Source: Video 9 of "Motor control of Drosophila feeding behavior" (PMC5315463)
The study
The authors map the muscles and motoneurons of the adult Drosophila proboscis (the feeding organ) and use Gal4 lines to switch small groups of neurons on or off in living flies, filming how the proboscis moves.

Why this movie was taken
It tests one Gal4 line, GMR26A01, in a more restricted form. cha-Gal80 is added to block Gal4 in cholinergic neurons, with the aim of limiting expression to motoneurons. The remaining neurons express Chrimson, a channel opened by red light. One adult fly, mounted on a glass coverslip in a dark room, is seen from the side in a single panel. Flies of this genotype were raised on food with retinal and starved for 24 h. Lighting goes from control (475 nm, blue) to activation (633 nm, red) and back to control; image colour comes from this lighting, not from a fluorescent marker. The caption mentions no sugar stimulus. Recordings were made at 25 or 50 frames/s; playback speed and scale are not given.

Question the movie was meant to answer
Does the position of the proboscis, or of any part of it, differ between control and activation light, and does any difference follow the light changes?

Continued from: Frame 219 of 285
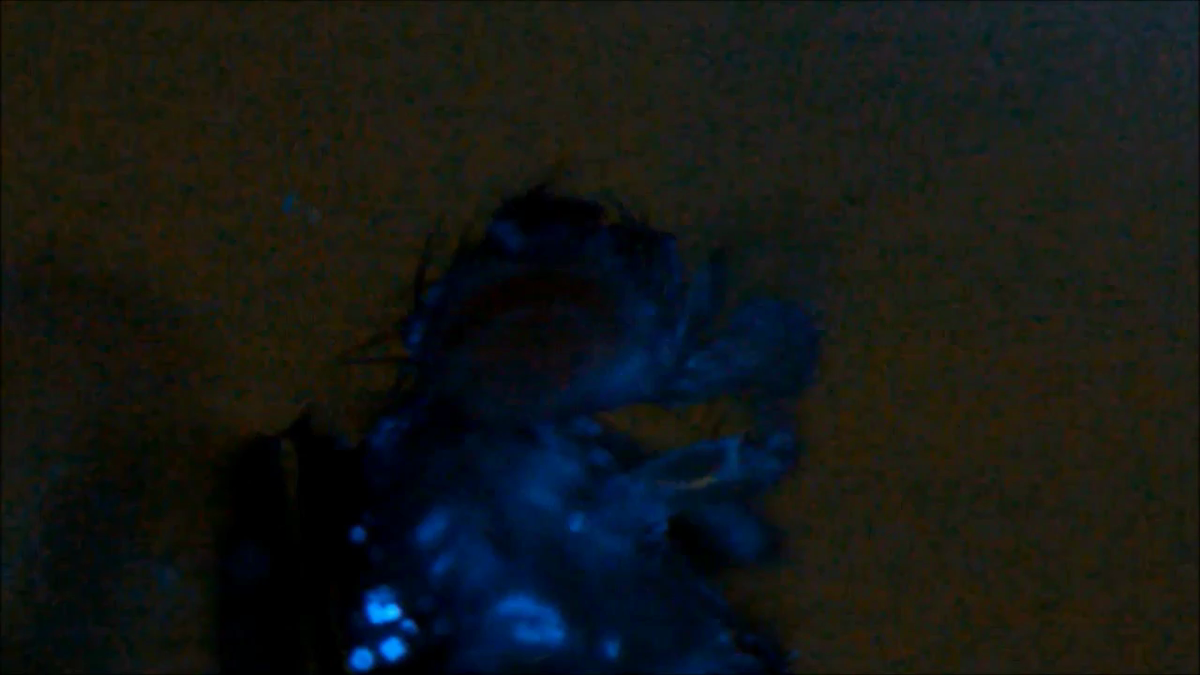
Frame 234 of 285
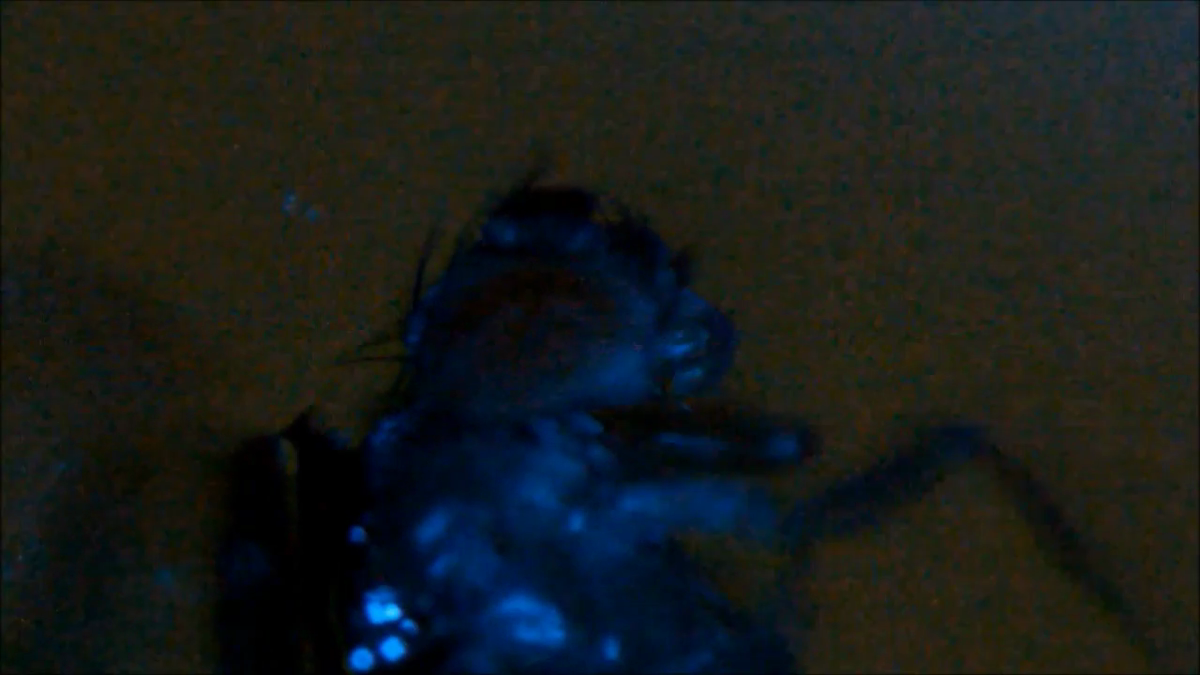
The fly is folding its proboscis back in control light, which is the off-response this test needed. Just after the switch the labella still stand out on their stalk. They then draw towards the face, hold an intermediate position through another foreleg stroke, and finally settle as creased lobes beside the eye, close to the posture before red light. The probable maxillary palp also becomes less prominent late on, consistent with the rostrum lowering as the haustellum folds.

Chrimson current has probably ended and protractor motoneuron firing has decayed, letting retractor muscles or elastic recoil fold the organ; the film cannot separate these. At 25–50 frames/s without editing, retraction takes about 0.3–0.6 s.

The head barely moves, and although passing tibiae may have nudged the labella, the proboscis is folded with the legs swung clear. The forelegs cycle on, so it is proboscis posture, not leg activity, that follows the light, supporting light-driven extension in this one trial.

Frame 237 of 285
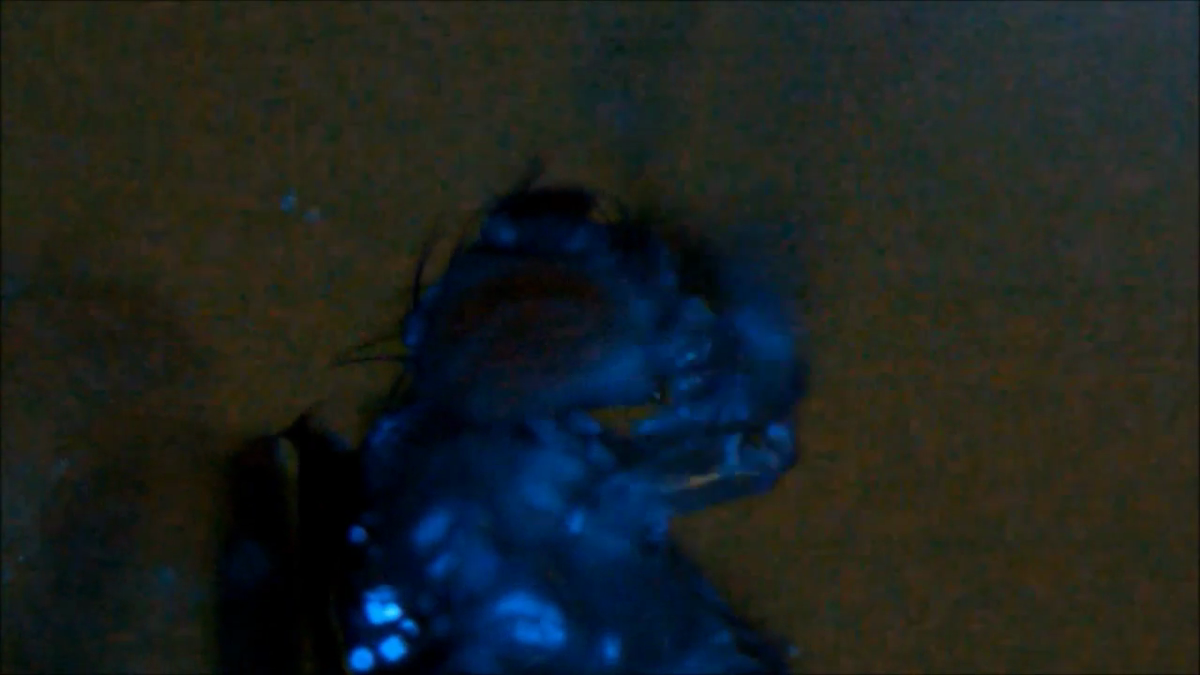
The fly whips both forelegs back up over its head in control light, while the proboscis shows no sign of coming out again. From hanging outward and down, the tibiae flex through face level, and within two frames a distal segment reaches past the crown, about 40–80 ms at 25–50 frames/s without editing. The lower femur also lifts towards its partner, so muscles at the leg base probably join the tibial flexors. This upstroke matches those seen before and during red light, which supports a thoracic leg programme, grooming-like or struggling, that does not depend on Chrimson.

The folding tibiae briefly mask the mouthparts. When they clear partly, the creased lobes still lie beside the lower eye margin. The smeared pale shape just beyond them is most likely a moving tibia, since it blurs while the lobes stay sharp. The head holds still, so the retracted posture probably survives the leg stroke, with protractor drive remaining low.

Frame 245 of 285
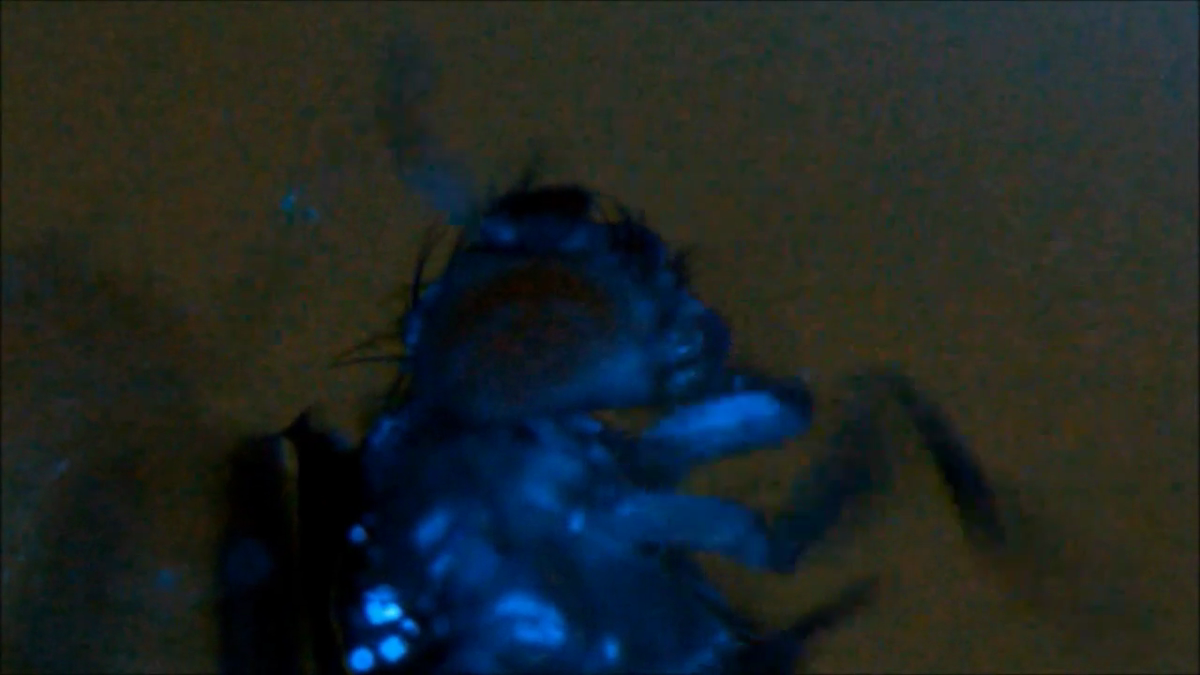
The fly keeps its proboscis folded in control light while its forelegs continue to beat and now fall out of step. Twice one leg swings outward while the other reaches up past the crown; between these, both tibiae fold over the face and then move away together. The second time, the femora also spread apart, so muscles at the leg bases contribute as well as the tibial flexors and extensors. The thoracic circuits for the two forelegs can therefore run together or apart, which makes this look less like strictly paired head sweeps; grooming and struggling both remain possible.

When the tibiae stand clear midway, a gap separates them from the face, and the creased mouthpart lobes lie beside the eye with no stalk. The head is still, so the proboscis itself is retracted. The proboscis has thus stayed in through repeated leg strokes, probably because protractor motoneurons remain quiet without strong Chrimson drive, and this weakens leg contact as the cause of the earlier extension.

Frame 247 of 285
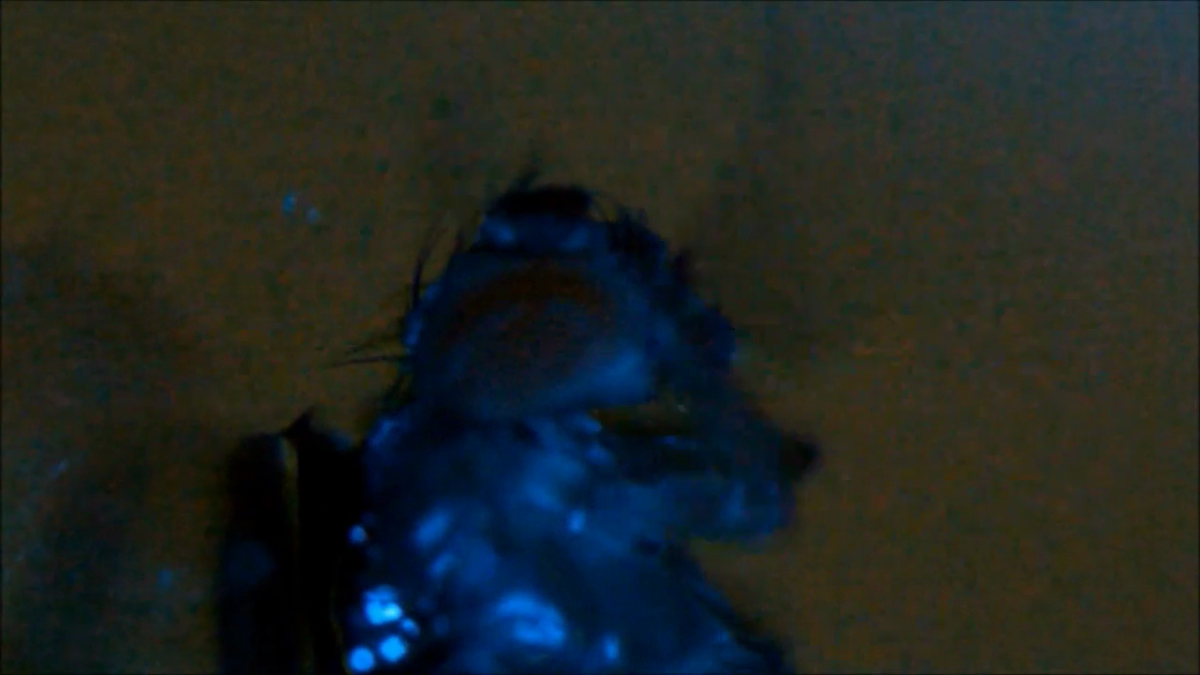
The fly brings its two forelegs back together over the face, so the out-of-step phase was brief and thoracic circuits soon re-paired the limbs. The outward-swung tibia folds up towards the head while the leg that had reached past the crown comes forward. The upper femur drops and the lower knee lifts slightly, leaving the knees close together. Muscles at the leg bases therefore probably act with the tibial flexors, all within two frames (40–80 ms at 25–50 frames/s without editing).

Midway, a dark, slender segment juts from face level. It is most likely a distal foreleg segment rather than an extended proboscis, because it is gone one frame later, whereas the light-driven extension was sustained and bore rounded labella on a stalk. The creased lobes are still partly visible beside the eye at that moment, but the folded tibiae then hide them, so final proboscis posture cannot be scored. The head holds still, and nothing suggests renewed protractor drive in control light.

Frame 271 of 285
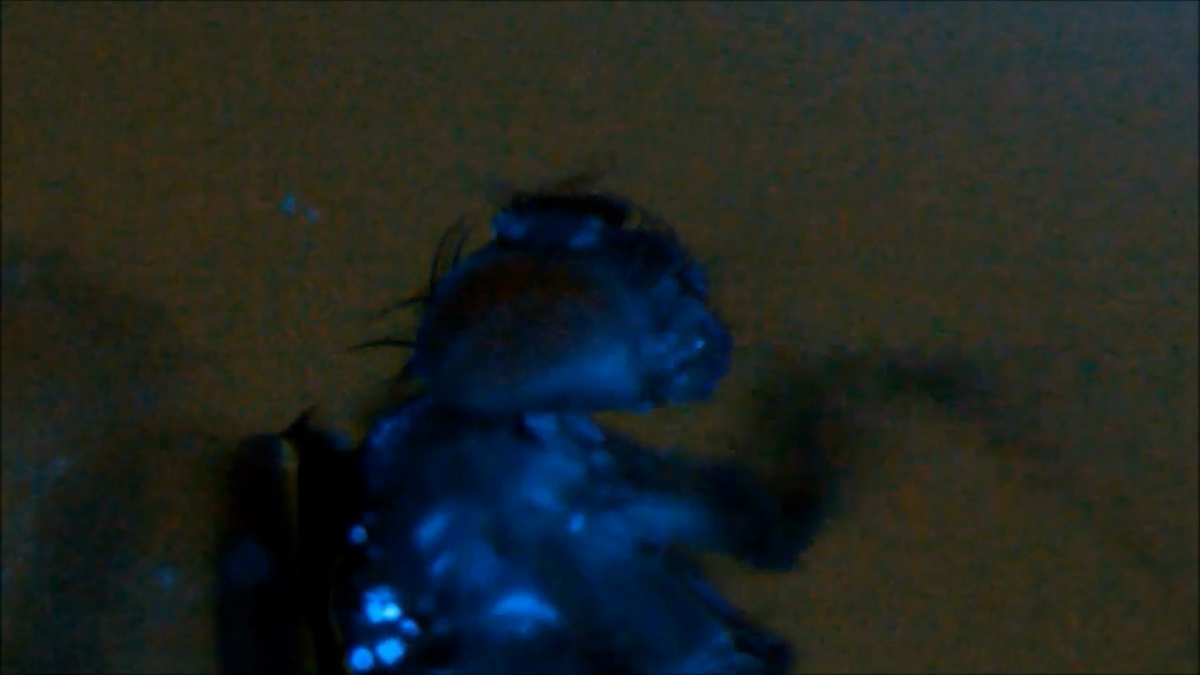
The fly keeps its proboscis folded in control light while its forelegs swing away from the face and continue cycling. With the tibiae off the face, the creased lobes again lie compactly beside the lower eye margin, with no labella on a stalk, which settles the posture left unscored in the previous note. Protractor motoneurons probably remain quiet without strong Chrimson drive. Control light has now lasted nearly as long as the red period, so this is a fair comparison of posture, though still only one trial.

The tibiae first extend up and outward, then one bends down while the other stays raised near the face. The distal segments next come close together in front of the head, before lifting and lowering again. This could be leg rubbing, which alternates with head sweeps in fly grooming, but no repeated rubbing is resolved, so struggling remains possible.

Late on, the crown, bristles and eye tilt together, probably through neck muscles, without the mouthparts extending.

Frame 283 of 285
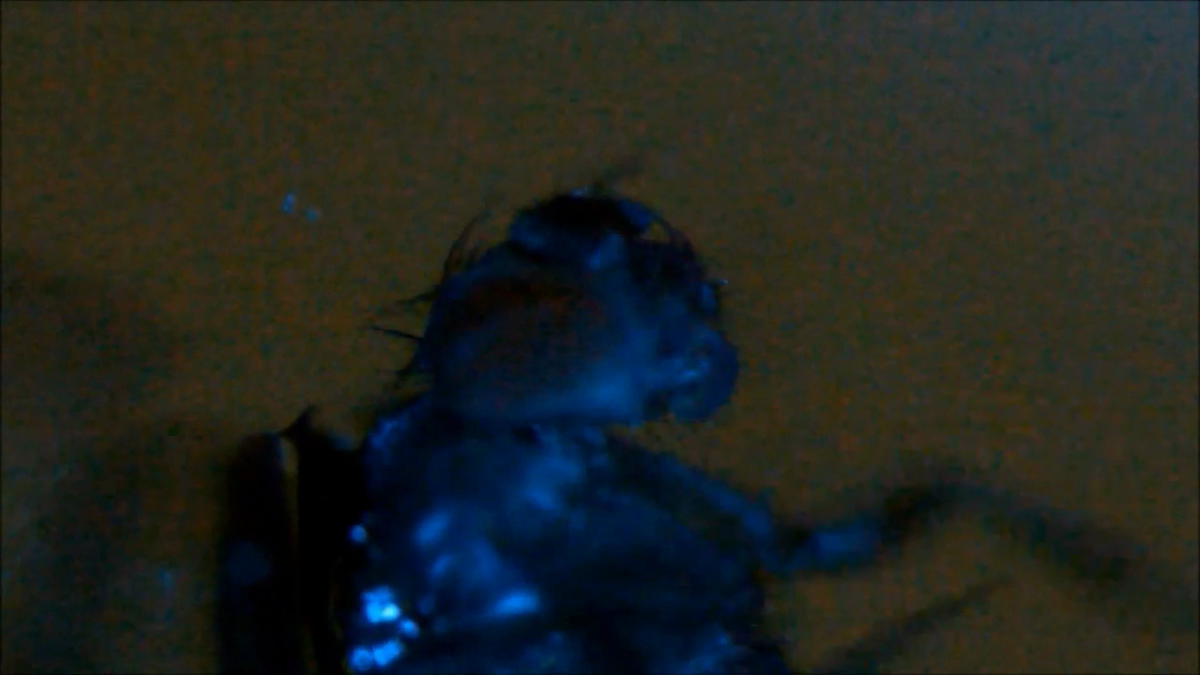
The fly ends the recording with its proboscis still folded in control light, while its forelegs swing down and out, away from the head. The tibiae first split apart and lift again. The femora then lower and separate, and both distal segments finish extended in front of the thorax. Muscles at the leg bases are therefore probably acting along with the tibial extensors. The last few frames hold one image, so their stillness is not a pause in thoracic motor output.

The head also pitches back and forth through about 7°, with crown, bristles, eye and face shifting together, probably through neck muscles. The rounded mouthpart lobe sits a little lower and looks fuller, as it did when the head tilted before red light, but it moves with the face and no stalk appears, so this is not renewed extension.

In this one trial the proboscis went out in red light and came back in control light, whereas leg beating spanned both. This fits Chrimson exciting protractor motoneurons, though the film cannot identify the cells or exclude remaining non-cholinergic interneurons.

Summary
The proboscis is a jointed organ: motoneurons in the subesophageal zone drive muscles that lift the rostrum, unfold the haustellum and move the labella, while other muscles retract it. Here red light should open Chrimson in the GMR26A01 neurons left after cha-Gal80, bypassing taste.

From frame 93 to 160, in control light, the fly beat its forelegs while the proboscis stayed folded whenever visible, even as the head tilted by up to 10°. Red light came on at frame 161. The labella began to bulge at about frame 165, paused part-way, jumped out at 174–175 as a probable maxillary palp swung clear, and were fully out by about 183–185, roughly their own width from rest. The extension held to frame 218 (red period 58 frames, 1.2–2.3 s at 25–50 frames/s if unedited), bending upward at about frame 210 without retracting. Control light returned at frame 219; the proboscis stayed out for about five frames, sat part-way in at 225–232, and was folded by 233–235, about 0.3–0.6 s after the switch. It stayed folded to the end; frames 282–285 hold one image. Protractor drive probably rose and decayed with Chrimson current. Leg beating continued throughout.

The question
Yes, proboscis position differs between the lights and follows both changes. It is folded in control light (frames 93–160), extended in red (fully from about 183 to 218) and folded again in control light (from about 234). It lags each switch by about 13 frames, to roughly half-way, longer than the Chrimson channel itself should need (closing time constant about 25 ms in cultured cells, PMC5931537), so motoneuron recruitment, muscle and mechanics probably set the pace. The labella and stalk move clearly; rostrum lift is inferred from the palp, which sits at the end of the rostrum (PMC7316511), and labellar spreading is not seen. The same study's film of this line without cha-Gal80 shows a similar posture in red light with palps out, so the response does not appear to need the cholinergic neurons.

The movie answers the positional question clearly for this fly and trial. It only partly supports a motoneuron cause: there is one light cycle, no control without retinal or Gal4 is shown, and the film cannot identify the active cells or exclude a visual response to red light.

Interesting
1. Extension is partial: the palp stays near the face, the stalk is short and the labella stay rounded (frames 185–218), whereas a wild-type fly tasting sucrose carries its palps well clear and straightens the haustellum. The line may drive rostrum protraction without the full set of haustellum and labellar muscles. In other work motoneuron 9 lifts the rostrum and extends the haustellum, while motoneuron 4 extends the haustellum alone (PMC7316511). Confidence is moderate, because legs and a side view could hide slight opening. Test with frontal close-ups, varied light intensity and mapping of labelled axons to muscles.

2. The proboscis paused partway both going out (about frames 167–173) and folding (225–232). Motoneurons may be recruited and fall silent at different times, or a joint may have a mechanically favoured middle position; leg contact could also contribute. Confidence is moderate for the pauses, low for their cause. Test with immobilised forelegs, repeated pulses, and muscle recordings or retractor silencing during light-off.

3. Foreleg beating continued before, during and after extension, sometimes in step and sometimes not (frames 237–247). Thoracic leg circuits can therefore run alongside proboscis extension. In grooming flies, head sweeps move the legs together and leg rubs move them in opposition (PMC8694699), but no steady rhythm stands out here, so grooming and struggling both remain possible. Confidence is high for the co-occurrence, low for the behaviour's identity. Test by tracking leg joints at high speed, giving the legs a foothold or dusting the head, and comparing rhythm across light periods.

